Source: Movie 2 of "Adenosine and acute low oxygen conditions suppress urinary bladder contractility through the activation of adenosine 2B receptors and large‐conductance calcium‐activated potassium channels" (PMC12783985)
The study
The authors cannulate and pressurise whole mouse bladders ex vivo at 37°C, record pressure and smooth muscle calcium, and test how adenosine signalling and low oxygen affect bladder activity.

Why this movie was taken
It compares detrusor smooth muscle calcium in two conditions. Left: baseline (physiological salt solution). Right: 5 µM 2-chloroadenosine (CADO), a stable adenosine analogue. Bladders are from myh11-GCaMP6f mice, with the calcium indicator in smooth muscle. Grey is widefield GCaMP6f fluorescence. Coloured relief is calcium event prevalence, the accumulated area and duration of extracted events at each point; value is shown by both colour (spectrum) and height. The viewing angle differs between first and last frames, probably a rendering choice. Recorded at 25.1 frames per second; the printed clock runs from 0 to 14.30 s. Printed field of view: 15.0 mm. Whether both panels show the same bladder is not stated.

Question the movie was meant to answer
Does CADO change the amount or distribution of calcium activity over the bladder surface, and if so, how?

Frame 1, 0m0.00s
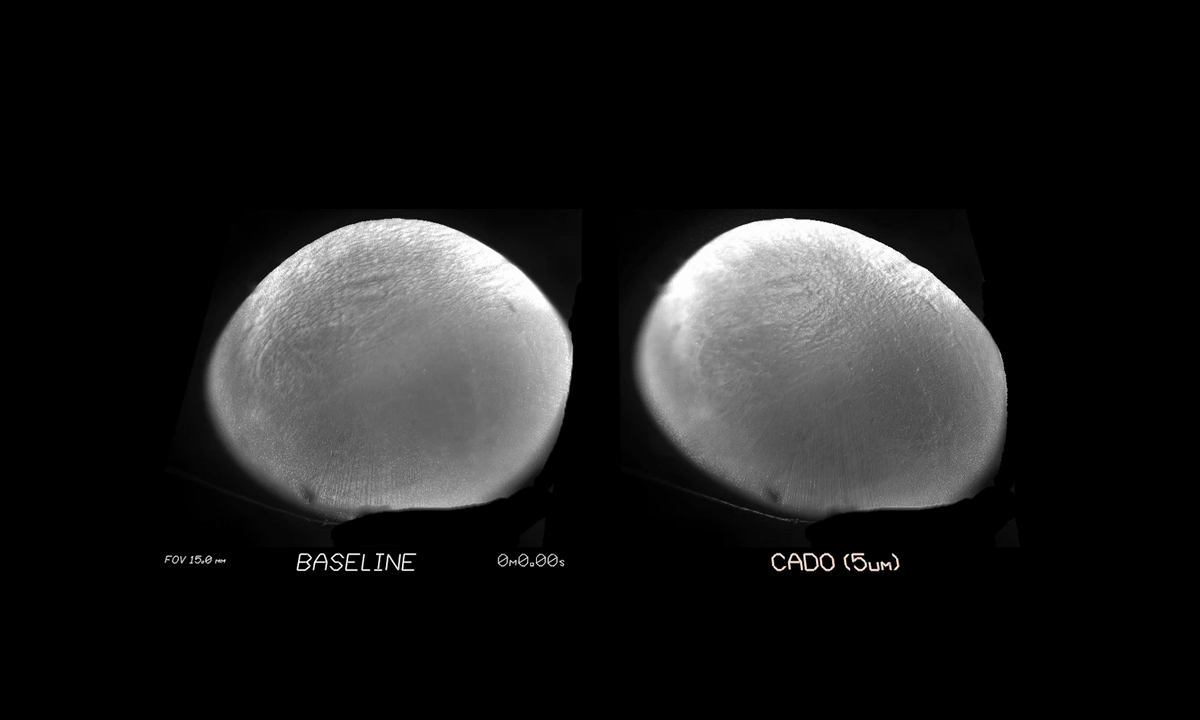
The detrusor, the bladder's muscular wall, is a mesh of interlacing smooth muscle bundles around the lumen. During filling it stays compliant, yet individual bundles keep firing. In other work on detrusor, spontaneous action potentials open L-type calcium channels and pass between cells through gap junctions, and the small transient contractions that result coincide with sensory nerve firing without voiding (PMC13134435). GCaMP6f, driven by the Myh11 promoter, reports the calcium in the muscle cells.

The experiment asks whether adenosine receptors alter this activity. CADO resists the breakdown that quickly removes adenosine. Gs-coupled A2 receptors could raise cAMP and quiet the muscle, partly by opening potassium channels, whereas Gi-coupled A1 receptors could oppose this; mice lacking A2B have overactive bladders (PMC11555164), which favours a quieting role, but the frame cannot say which receptor dominates.

At time zero the wall is stretched into a rounded dome in both conditions, and the bundles show as fine, differently oriented ridges. The two walls share fold patterns and dark marks, so this is probably one bladder recorded twice. GCaMP6f glows throughout the muscle in both, but a single frame cannot separate resting fluorescence from a calcium event, and the brighter upper margins may reflect wall curvature or lighting. No event prevalence is mapped yet, so neither condition can be called more active.

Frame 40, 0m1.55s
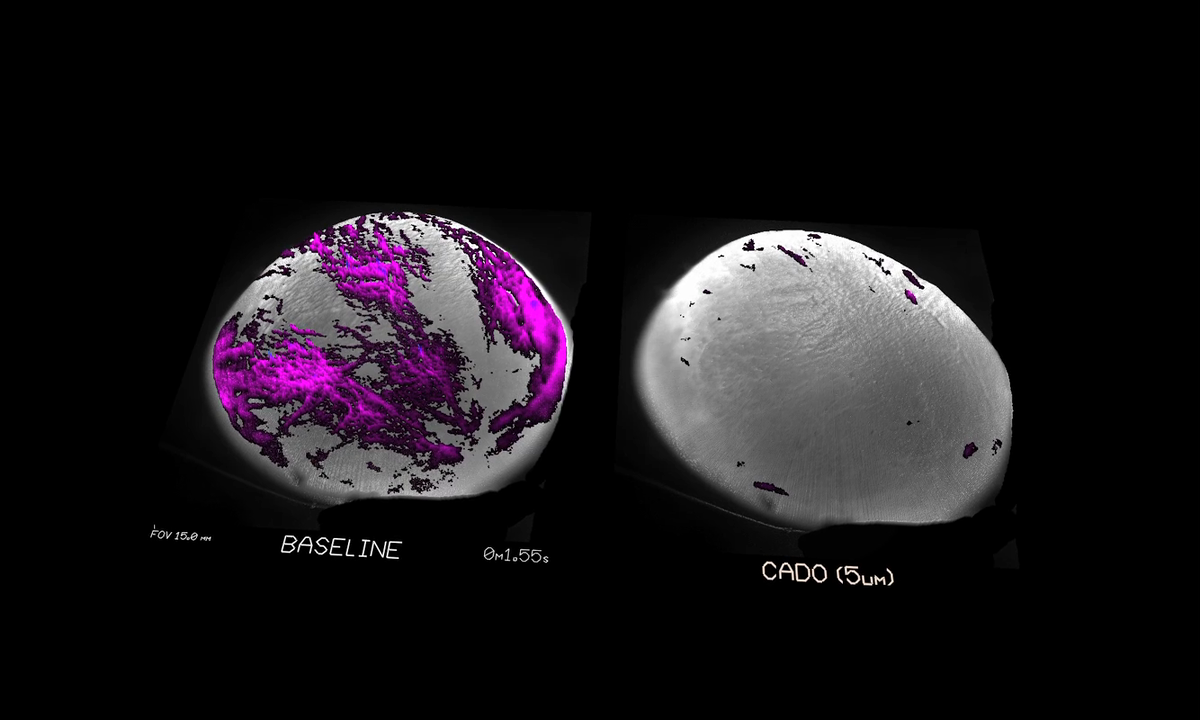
At baseline the detrusor fires from several places almost at once, while under CADO it is nearly silent. Calcium events appear by 0.08 s on both flanks, near the dome and across the mid-wall, too scattered for one wave from a single pacemaker; in the authors' event-extraction movie of this same recording they are already under way at time zero. The active areas lengthen and branch along the bundles, as expected if calcium action potentials pass preferentially between coupled cells along each bundle, and the mid-wall and dome territories join by 1.55 s. They are not simultaneous, though: the inner left flank and mid-wall stop by about 1.1 s, as the dome builds up from about 0.7 s and the right flank continues. The map accumulates, so it shows where muscle has fired, not where calcium is still high.

Under CADO, only small, isolated flecks appear, several elongated like short bundle segments, on well under 1% of the wall against roughly 40% at baseline. The muscle can still raise calcium, but events start less often, spread less, or both. A2 receptor signalling through cAMP and potassium channels would probably do this by hyperpolarising the cells, though 1.55 s could also catch a quiet spell.

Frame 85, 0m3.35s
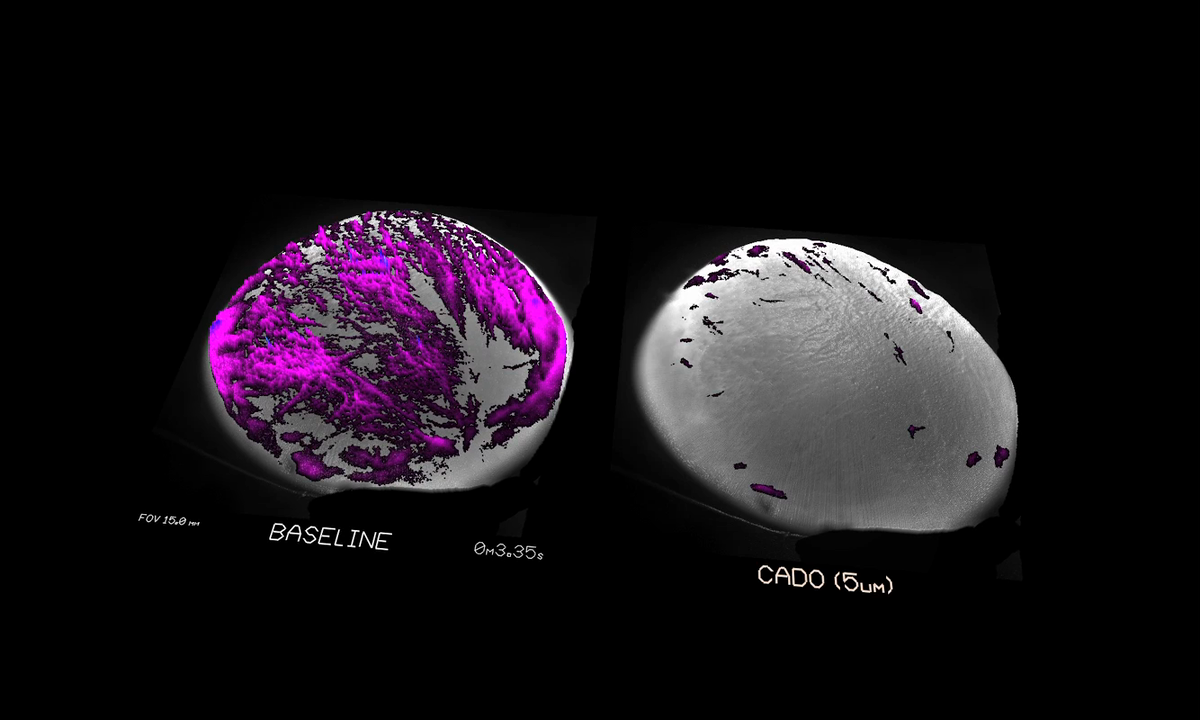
At baseline, detrusor activity moves round the left side of the wall while much of the muscle that fired first rests. The central mid-wall gains little prevalence and the dome falls quiet by about 2.2 s. The shoulder above the left flank fires from about 1.5 to 2.7 s, and the outer left flank takes over from about 2.3 s and is still active at 3.35 s, so calcium is elevated there a second time. The order, shoulder then flank, with each area overlapping the next, fits excitation passing slowly between neighbouring bundles better than unrelated local starts. Other sites fire apart from this sweep: a narrow band between dome and right flank, and separate patches low on the wall, one only after about 3.0 s. The wall therefore runs a regional sweep alongside local events, not one organ-wide wave, and part of the right mid-wall remains silent.

Under CADO, new short streaks appear along the upper wall and flecks enlarge on the left shoulder, but none joins into a broad territory. The continued contrast makes a brief quiet spell less likely. Events still start, so CADO probably limits their spread as well as their number, though weaker calcium rises escaping detection could look similar.

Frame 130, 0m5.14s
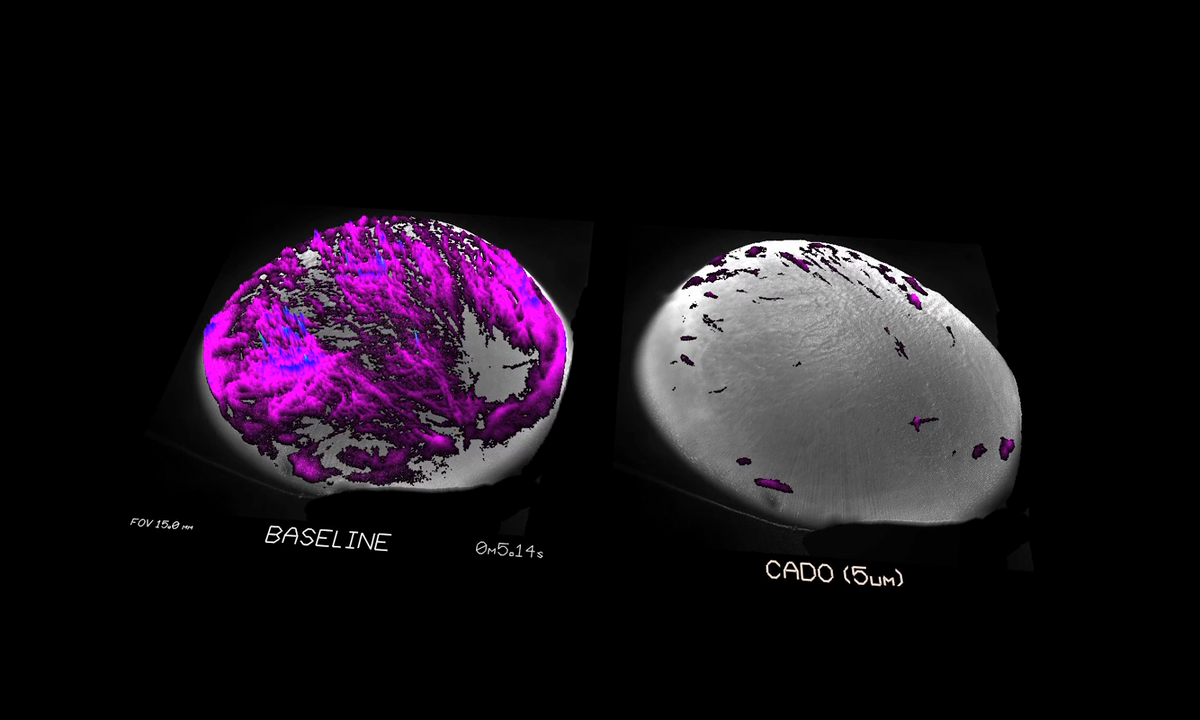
At baseline, the left flank's activity travels on as a regional wave into neighbouring muscle. From the outer flank, calcium events close inward over the inner bundles, which had already fired at the start and gain prevalence steeply from about 3.4 to 4.4 s. The front reaches the wall below the flank by about 3.9 to 4.5 s and, from about 4.3 s, runs along narrow oblique bundles toward the lower right wall, where a patch fires last, near 4.9 s. Event extraction from this same recording shows each active area touching the next as the earlier one switches off, so conduction along and between coupled bundles is the likeliest explanation. The upper wall and right flank fire separately from about 3.8 s, and the strip between flank and dome largely fills. A right mid-wall island is still mostly silent, perhaps poorly coupled or below threshold, and the dome is starting again by about 5.0 s.

Under CADO, one low right fleck grows a short sidearm, probably calcium spreading briefly along a bundle before failing. Streaks multiply along the upper wall, and a tiny mid-wall event appears, but none recruits a territory. This fits reduced excitability limiting spread.

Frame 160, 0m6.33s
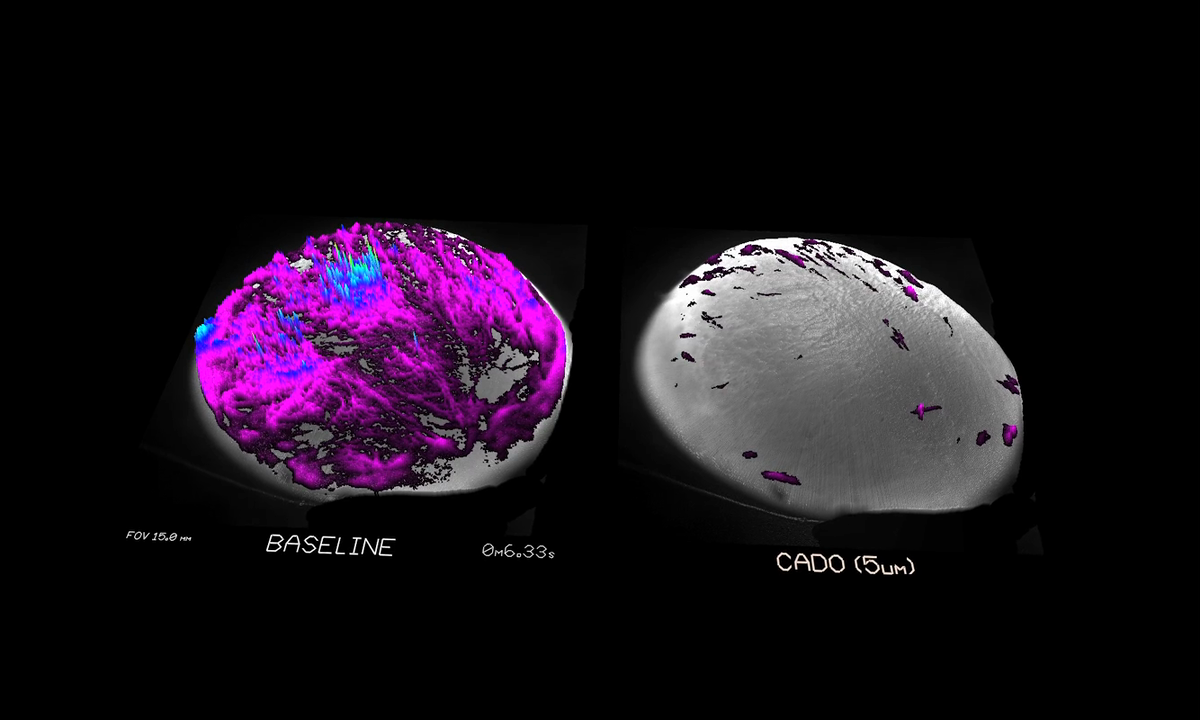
At baseline, detrusor activity shifts to the upper wall, where the dome and the outer left flank fire together. The dome starts at about 4.9 to 5.2 s and the outer left flank at about 5.2 s, and the shoulder between them is active at the same time, linking the two. The dome stays active up to 6.33 s without an obvious gap, so its steep gain in prevalence reflects one prolonged burst, probably carried by trains of action potentials, more than a series of separate ones. The inner left flank, whose second round ended near 4.4 s, gains little; different territories take turns. From about 5.6 s the activity also involves the bundles between dome and right flank.

The lower ends of these bundles cut into the right mid-wall island from about 5.8 s, leaving silent remnants. Much of it was therefore excitable, and may have been waiting for sufficient drive from active neighbours above. A separate burst low on the wall, from about 5.3 s, fills gaps there.

Under CADO, a new short streak starts on the right flank at about 5.5 s and stops after slight growth. Local initiation persists, but regional recruitment still fails.

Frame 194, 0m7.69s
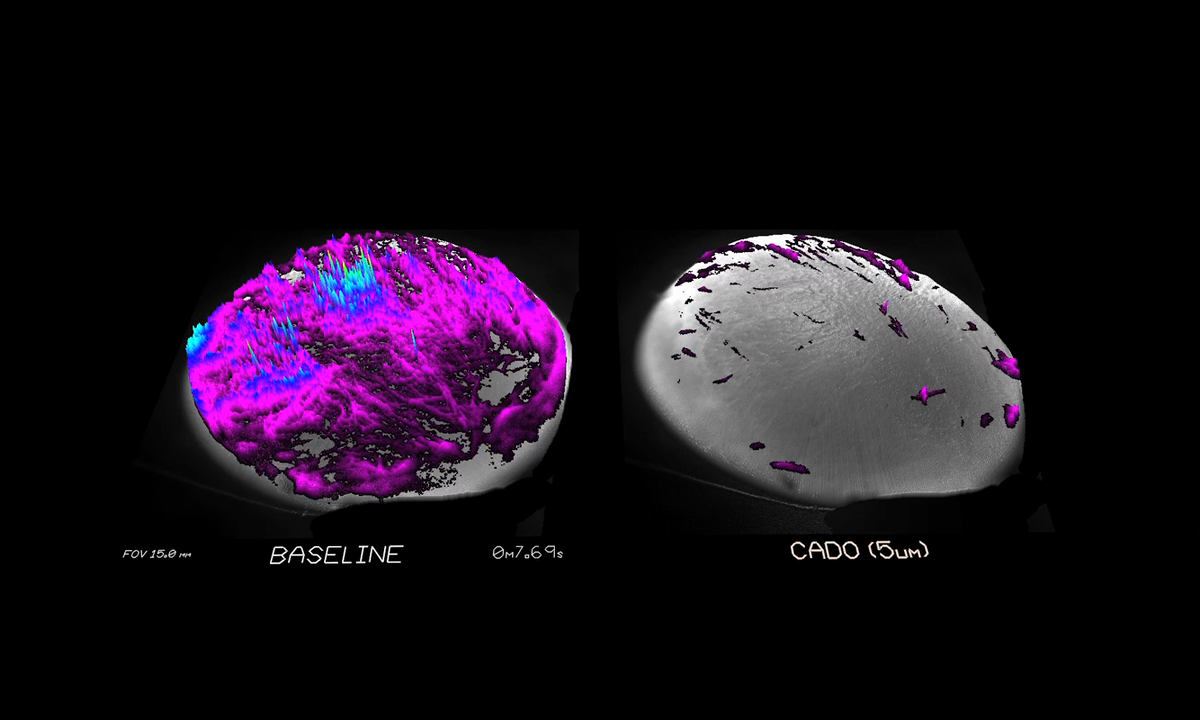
At baseline, the dome's burst ends as it reaches the last quiet central muscle, and the left flank begins another inward sweep. The silent strip between left flank and dome mostly fills by about 6.8 s, while activity slides from the dome down the bundles toward the right mid-wall and thin diagonal bundles fire across the wall; this fits regional drive bringing lagging bundles to threshold. The dome is quiet after about 6.8 s. Meanwhile a patch at the lower rim of the left flank fires from about 6.7 s, and calcium events extend from it into the inner flank from about 7.1 s, continuing at 7.69 s. The inner flank last fired near 4.2 s, so it has rested for about 2.5 s, far longer than one action potential and its afterpotential, and slower recovery is probably needed. Remnants of the right mid-wall island stay silent.

Under CADO, short events keep starting: new mid-wall flecks appear by about 7.0 s, a left-shoulder cluster enlarges by 7.45 s, and patches grow at the right margin. Some upper-margin streaks now merge, so local clustering is possible, but most of the wall remains silent. The muscle is still excitable, with broad recruitment suppressed.

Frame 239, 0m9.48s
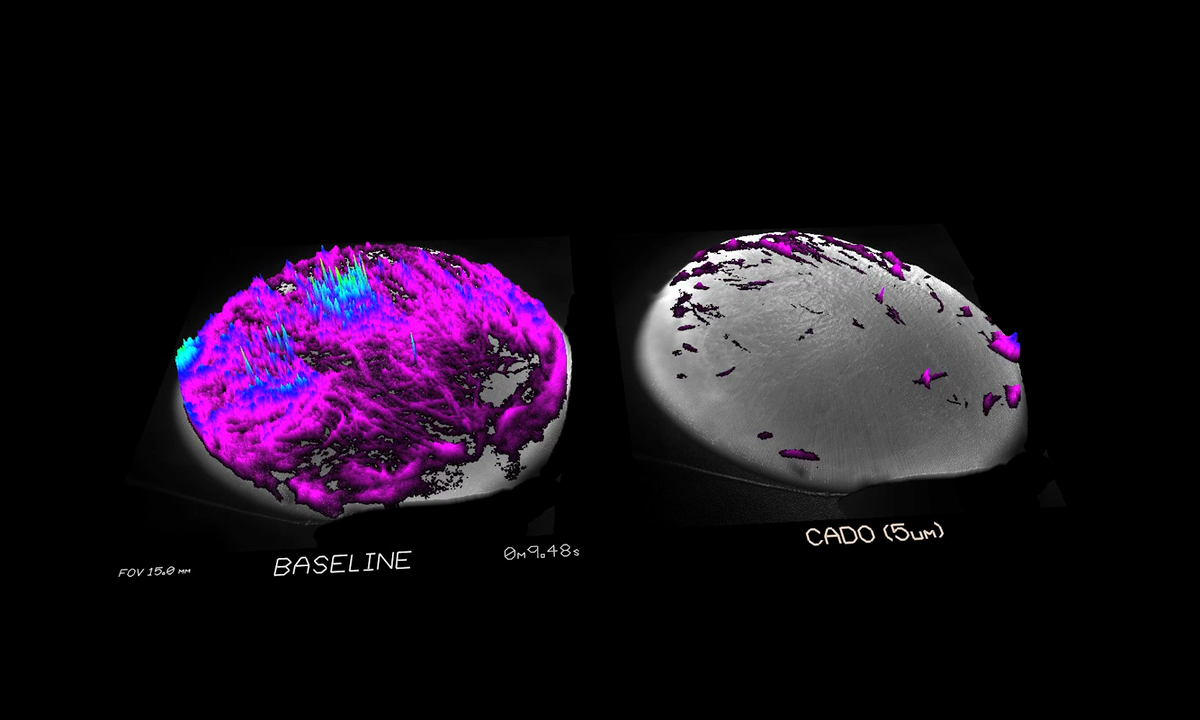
At baseline, the left flank's sweep ends low on the left wall, the detrusor then rests briefly, and a new bout begins at several upper sites together. Activity moves down from the inner left flank into the low left wall at about 7.8 to 8.4 s, filling the gap there except for remnants; in the event extraction of this recording the active area slides continuously from one to the other, so conduction is the better explanation. By 8.6 s only about 2% of the wall is active. The upper wall between dome and right flank then fires from about 8.8 s, and by 9.48 s the left shoulder, outer left flank, right flank and right margin are all active, with about 15% of the wall firing. The dome is only beginning to join. Starts this close together on opposite sides suggest that distant territories can become ready, or be triggered, at about the same time. A short streak also appears low on the right wall by 9.16 s.

Under CADO, activity grows in clusters rather than spreading. The left-shoulder cluster expands by 8.29 s and upper-margin streaks thicken and join. One right-margin patch gains height through 8.61 s, showing repeated or sustained calcium there, and its lower neighbour enlarges by 8.88 s. Suppression therefore looks uneven, perhaps because bundles differ in excitability or receptor signalling. The central wall remains almost entirely silent.

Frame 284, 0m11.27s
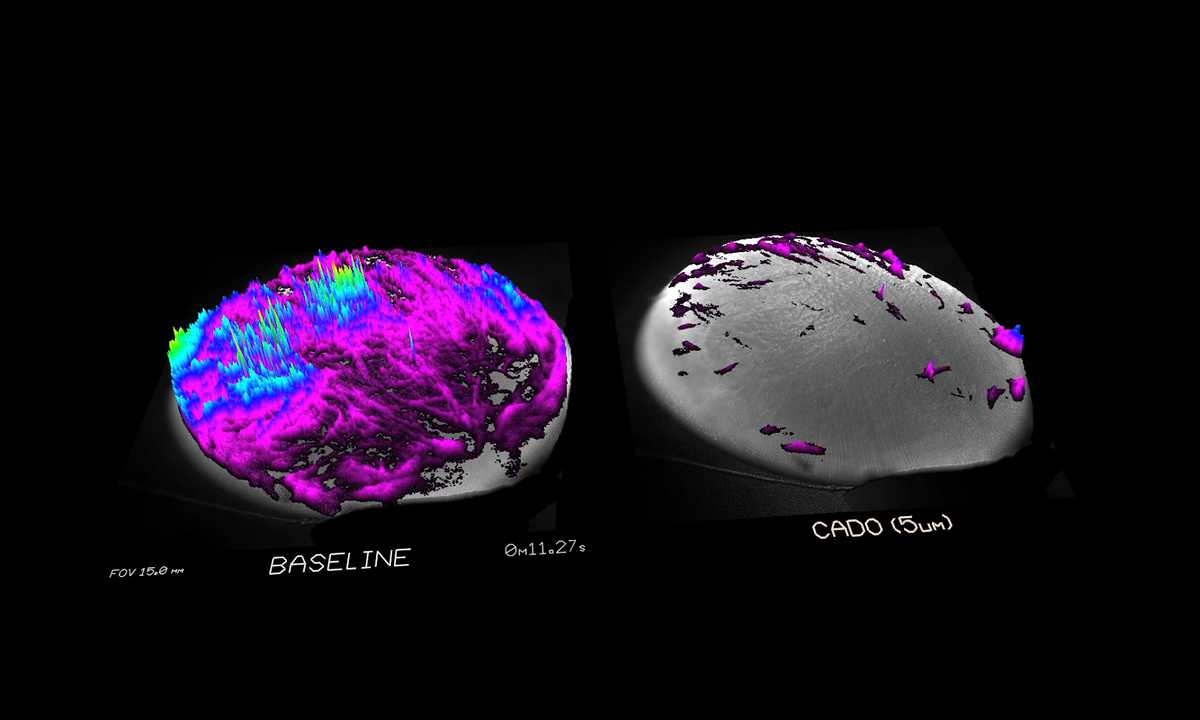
At baseline, the left flank carries a slow calcium wave from the upper outer edge inward. The outer flank and shoulder are already active, the lower outer flank fills by about 10.2 to 10.4 s, the inner flank follows from about 10.4 s, and its lower edge is last, at about 11.2 s. In the event extraction of this recording the active area is one continuous patch that advances as its rear switches off, so this is probably propagation between coupled bundles and not a set of separate starts. The patch shifts by roughly a quarter of the bladder's width in 1.8 s, slow for electrical conduction within one bundle, so excitation is probably delayed as it passes from bundle to bundle. The inner flank has now fired at about 0.6, 4.2, 7.7 and 11.0 s, a regular interval of about 3.5 s; the dome, with a weaker burst near 10.5 s, is less regular. The right flank fires until about 10.5 s and right mid-wall bundles briefly at about 9.9 s, though remnants there stay silent.

Under CADO, the muscle adds little: left-shoulder flecks enlarge modestly, a tiny event appears low on the wall by about 11 s, and established marginal patches scarcely grow. None of the baseline's regional re-excitation occurs, so CADO probably suppresses recurrent bursts as well as spread.

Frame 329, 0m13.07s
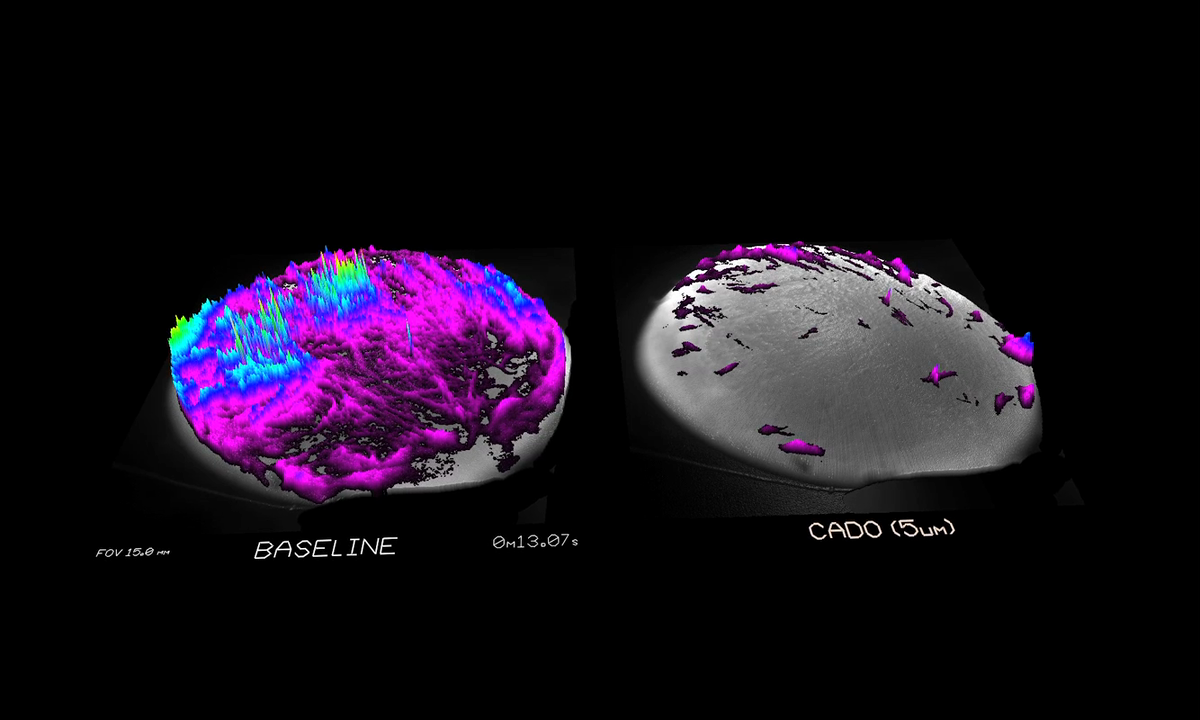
At baseline, the detrusor falls almost silent and then starts to fire again. Once the left flank's wave dies out, hardly any calcium event is detected from about 11.5 to 12.3 s, on any part of the visible wall. The first clear activity is local: a patch low on the wall, which had fired several times before, gains prevalence from about 12.4 s and fades near 13.07 s. The flank above it is quiet at that time, so a local start fits better than conduction. By 13.0 s a few streaks return at the dome and the outer left flank is just beginning. These two territories have paused for about 2 s, which a single afterhyperpolarisation probably cannot explain; slower changes in calcium stores or potassium conductance may contribute. Since territories that fired in sequence are now silent together, the wall alternates between active bouts and quiet spells.

Under CADO, a few left-shoulder and right-margin patches grow slightly, but no new territory is recruited. Because baseline is also quiet here, this interval alone discriminates weakly; the contrast rests on the missing regional bursts earlier.

